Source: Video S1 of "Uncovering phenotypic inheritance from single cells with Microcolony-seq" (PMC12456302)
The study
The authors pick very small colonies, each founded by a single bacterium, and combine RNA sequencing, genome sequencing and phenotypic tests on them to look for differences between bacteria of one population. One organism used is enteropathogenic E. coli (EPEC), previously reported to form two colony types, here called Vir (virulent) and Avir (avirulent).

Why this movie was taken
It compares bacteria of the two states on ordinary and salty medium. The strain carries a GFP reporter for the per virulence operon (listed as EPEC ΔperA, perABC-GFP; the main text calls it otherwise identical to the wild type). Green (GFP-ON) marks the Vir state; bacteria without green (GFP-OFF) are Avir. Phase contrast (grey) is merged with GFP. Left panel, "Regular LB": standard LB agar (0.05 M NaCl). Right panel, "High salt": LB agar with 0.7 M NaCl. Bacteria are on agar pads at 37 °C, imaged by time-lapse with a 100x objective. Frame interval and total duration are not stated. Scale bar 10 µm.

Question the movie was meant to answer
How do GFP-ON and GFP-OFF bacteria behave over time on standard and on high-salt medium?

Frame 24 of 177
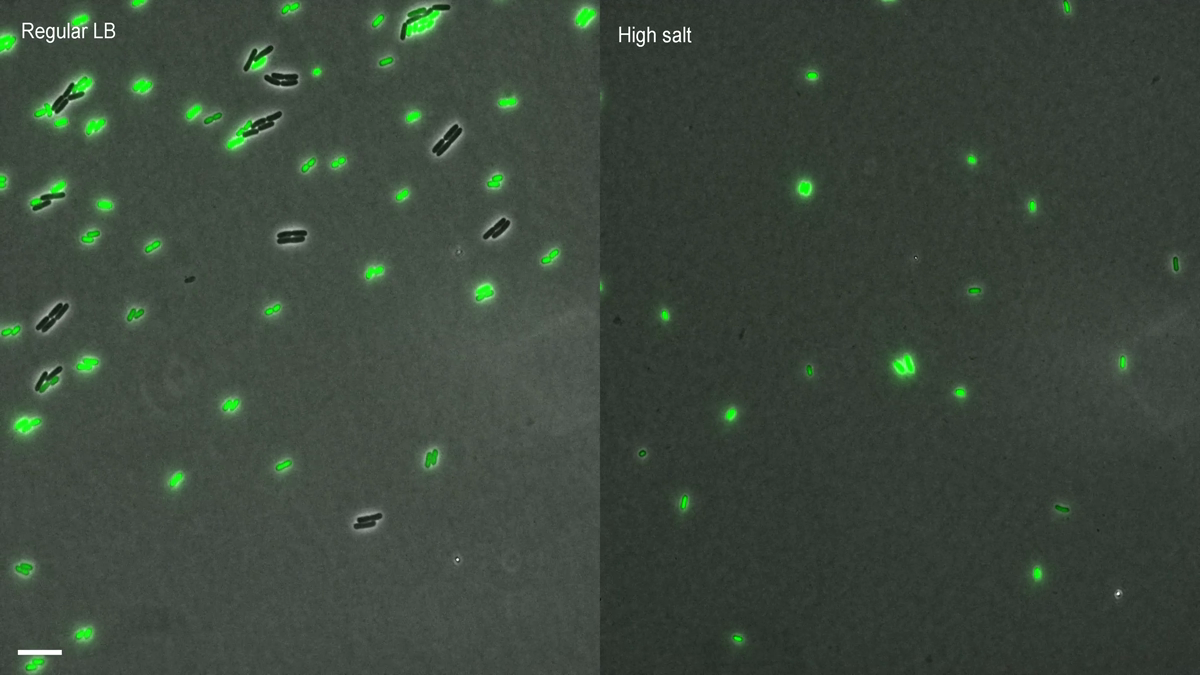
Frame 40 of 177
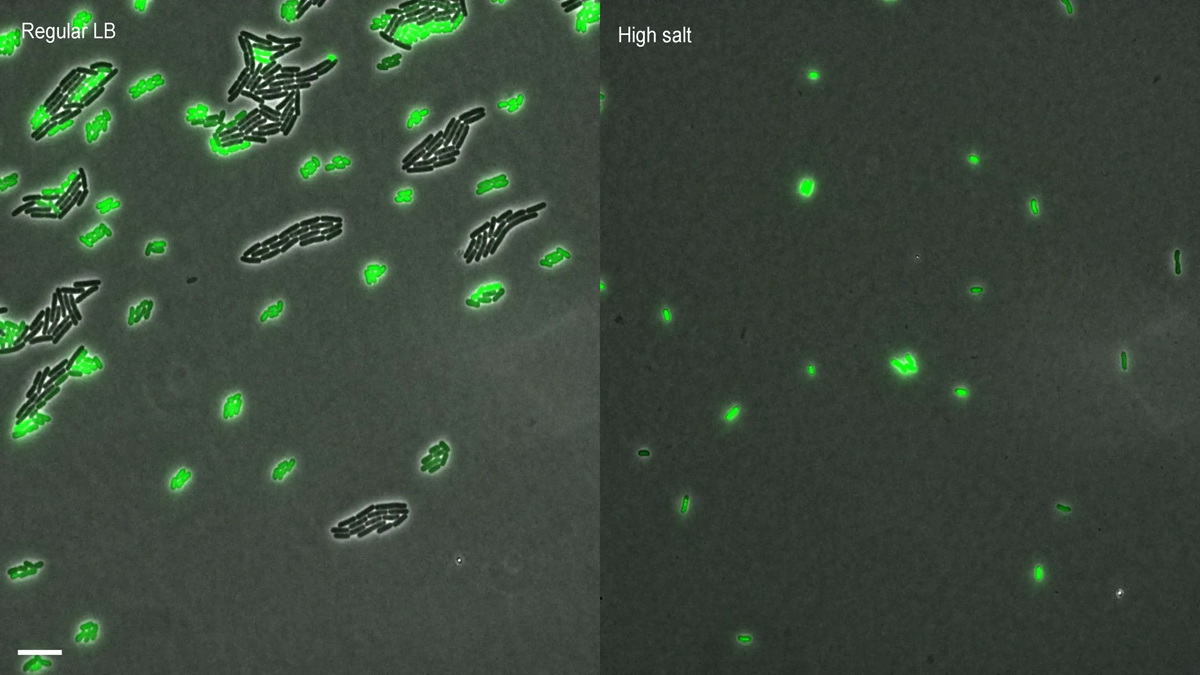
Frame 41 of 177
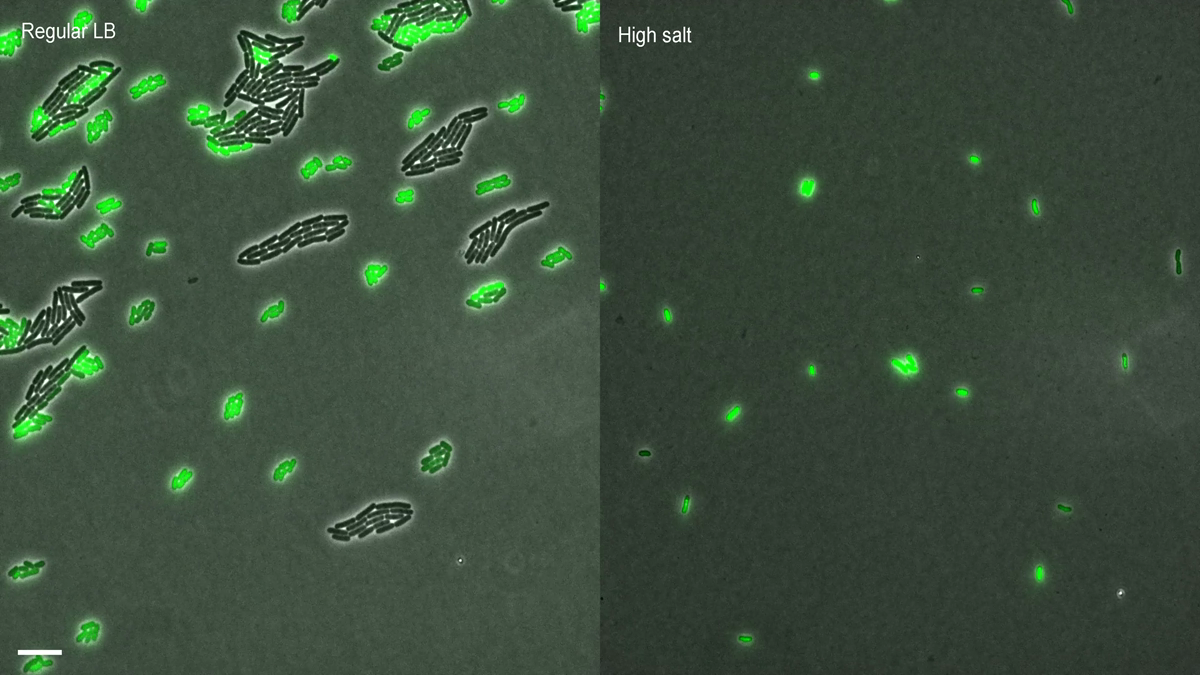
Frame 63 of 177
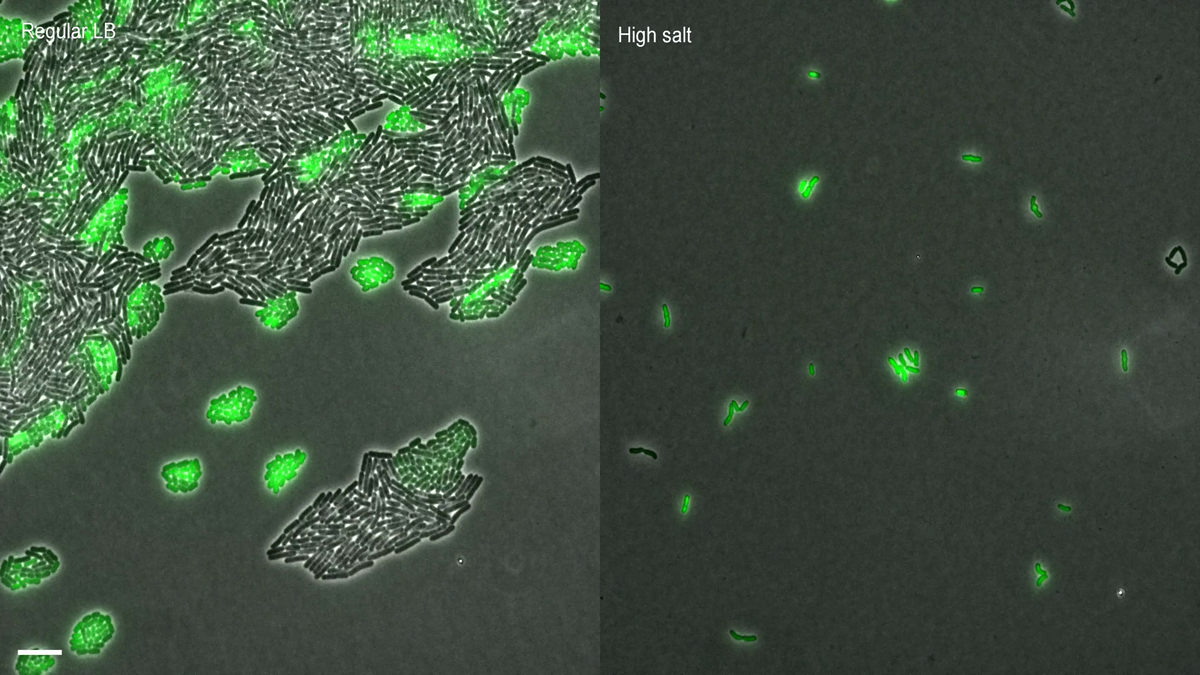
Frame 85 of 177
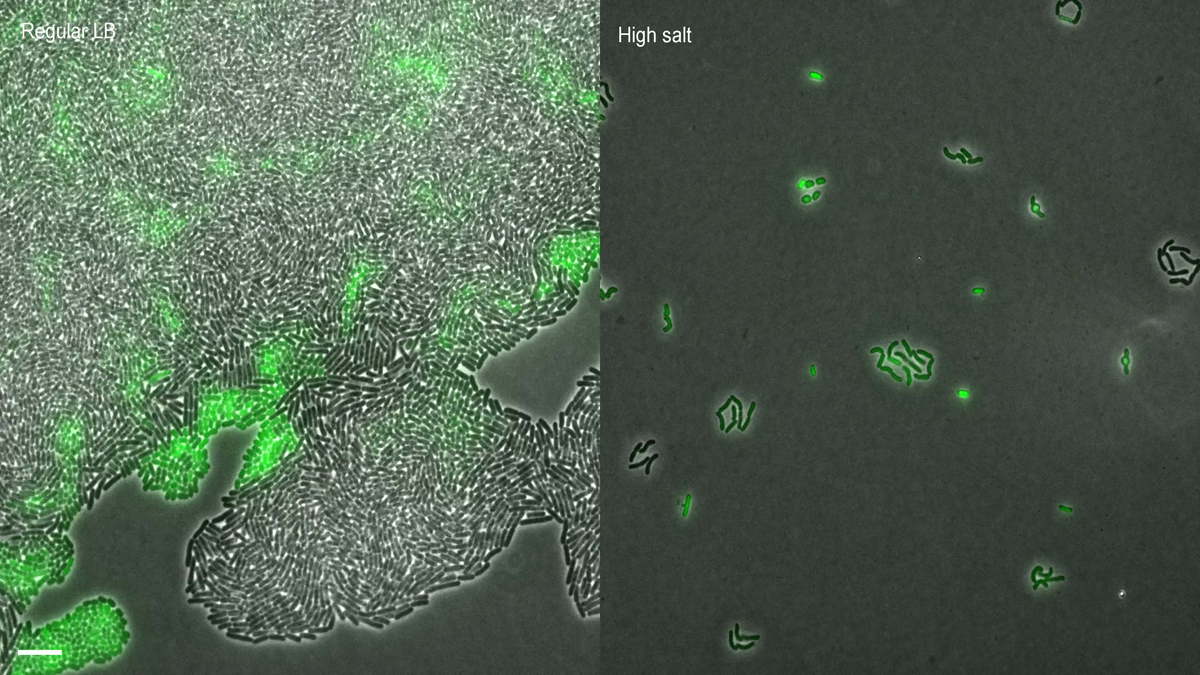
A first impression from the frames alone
Growing salt lineages founded by GFP-positive cells darken over many divisions, while Vir colonies on LB stay bright. Every salt founder that can be read carries GFP at the start, yet by about frame 105 nearly all colonies that grow look like Avir colonies. Notes 3, 6 and the summary found total signal level or slightly falling as area rose, and an undivided cell held its GFP, so dilution without replacement fits better than bleaching. On LB, Vir colonies of comparable cell number stayed bright. Salt may close the per loop during growth, so that outgrowth itself turns Vir lineages into a dark state. Alternatives are generally weak protein synthesis, loss of a reporter plasmid, or poor GFP maturation. The movie does not show whether the dark state persists after salt is removed.

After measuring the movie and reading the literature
Salt-grown bacteria dilute away their virulence reporter
On very salty medium, seven of seven measured bacterial lineages that began green with a virulence reporter gained almost no green while multiplying, so their descendants turned dark, whereas sixteen of sixteen measured green colonies on ordinary medium kept adding green; the source paper already states this switch to the dark state.

Cause and permanence cannot be tested here: there is no RNA, no second reporter in the same cells, no plasmid test and no return to LB. What can be tested is whether salt colonies founded by green, virulent-state cells go dark by dilution, and they do.

All 19 cell bodies found in the salt field at the start carry green; five dark specks without it found no traced colony. I measured seven growing lineages to frame 115, before merging. In 7 of 7, area rose 4.7 to 28.5 fold while total green ended between 0.63 and 1.18 of its start. Two more growers at the field edges also began green and darkened, by eye. The bright central pair behaves the same and darkens last. The measure does find synthesis where it exists: in 16 of 16 trackable green LB colonies total green rose with area (slopes 0.43 to 1.42, against -0.22 to 0.05 on salt). An undivided unclipped cell lost 17% over 105 frames, so bleaching is too weak to be the main cause.

Some measurements complicate this. Bright founders are clipped early, so their first totals are too low. Totals on salt rose 3 to 22% by about frame 40, including 10% and 18% in the two unclipped founders while their area about doubled. Late totals fell in 6 of 7 lineages, to 0.58 in the central one, more than dilution alone predicts. One LB colony partly darkened (all). So I claim little net synthesis, not zero synthesis from the first frame.

The reader's proposed cause, closing of the per loop, is plausible but inferred. The reporter plasmid itself supplies perABC, so plasmid loss would mimic a switch, though near-flat totals in every measured lineage make it unlikely. General loss of expression is countered by the authors' constitutive-GFP colonies, green on the same agar, but that is one time point, and a partial effect remains open. Other founders stalled, rounded up or lysed instead of growing.

The source paper already reports the core result: Vir bacteria on salt either became GFP-OFF or failed to survive, shown in Fig 2B and likened to the stationary-phase reset. The nearest earlier paper I opened defines the memory switch and strain, with no salt result in the passages read. What is left is quantification, and the point that in this field the measured growers are converted green lineages. The other movie has no GFP or salt. Sound, but already in the paper, so scored low.

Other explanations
1. Photobleaching: an undivided unclipped cell loses 17% over 105 frames while lineages darken many-fold. Methods state minimal excitation. It may contribute to the late fall in totals. As main cause about 3%.
2. General slow protein synthesis or poor GFP maturation in salt: translation elongation slows under hyperosmotic stress (PMC5821080, abstract only). But growing cells must make protein, and constitutive GFP is visible on salt. As main cause about 25%; partial contribution not excluded.
3. Reporter plasmid loss: the reporter is a low-copy plasmid carrying perABC in a ΔperA strain (PMC5295817), so loss would mimic a switch. Near-flat totals in 7 of 7 lineages would require nearly simultaneous loss; loss should be uneven. No plasmid test exists. About 5%.
4. Overgrowth by cells GFP-OFF at the start: 0 of 7 measured colonies, and neither of two edge colonies, begins from one. Rejected for this field only. The two dimmest founders (totals 3382, 6237) could already have been leaving the Vir state; five brighter lineages could not be explained so.
5. Display scaling or clipping: late, unclipped frames and the two unclipped founders agree, and the same measure rises on LB. Rejected as main cause.

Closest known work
PMC12456302 (opened) is nearest: same movie, same conclusion of switching to GFP-OFF. Left as new: per-lineage totals, the LB contrast in numbers, and the origin of the measured growers in GFP-positive founders, which its video title 'Only the Avir subpopulation grew' underplays.
PMC5295817 (Ronin 2017, opened): the per memory switch and the ΔperA/pPerABC-GFP strain. The SMALL state is inherited for tens of generations on LB and resets in stationary phase; no salt result in the passages read.
PMC5821080 (not opened, abstract): hyperosmotic slowing of translation in E. coli; bears on a rival, not on per.
PMC5179001 (not opened, abstract): temperature-responsive bistable Yersinia virulence switch, an analogous kind of control.

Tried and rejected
Bleaching, clipping, background steps and hidden GFP-OFF founders were tested and rejected as main cause. My earlier statement that synthesis stops from the first frame in all lineages was dropped: bright founders are clipped early and totals rose 3-22%. My earlier statement that no LB green colony darkens was also dropped: (424,458) partly does. Not every founder grows: one four-cell group rounds up and fades and several cells never divide or lyse, so green is also lost by death there; these are not counted as dilution. Traces after merging were discarded. Literature searches for salt control of per found nothing closer.

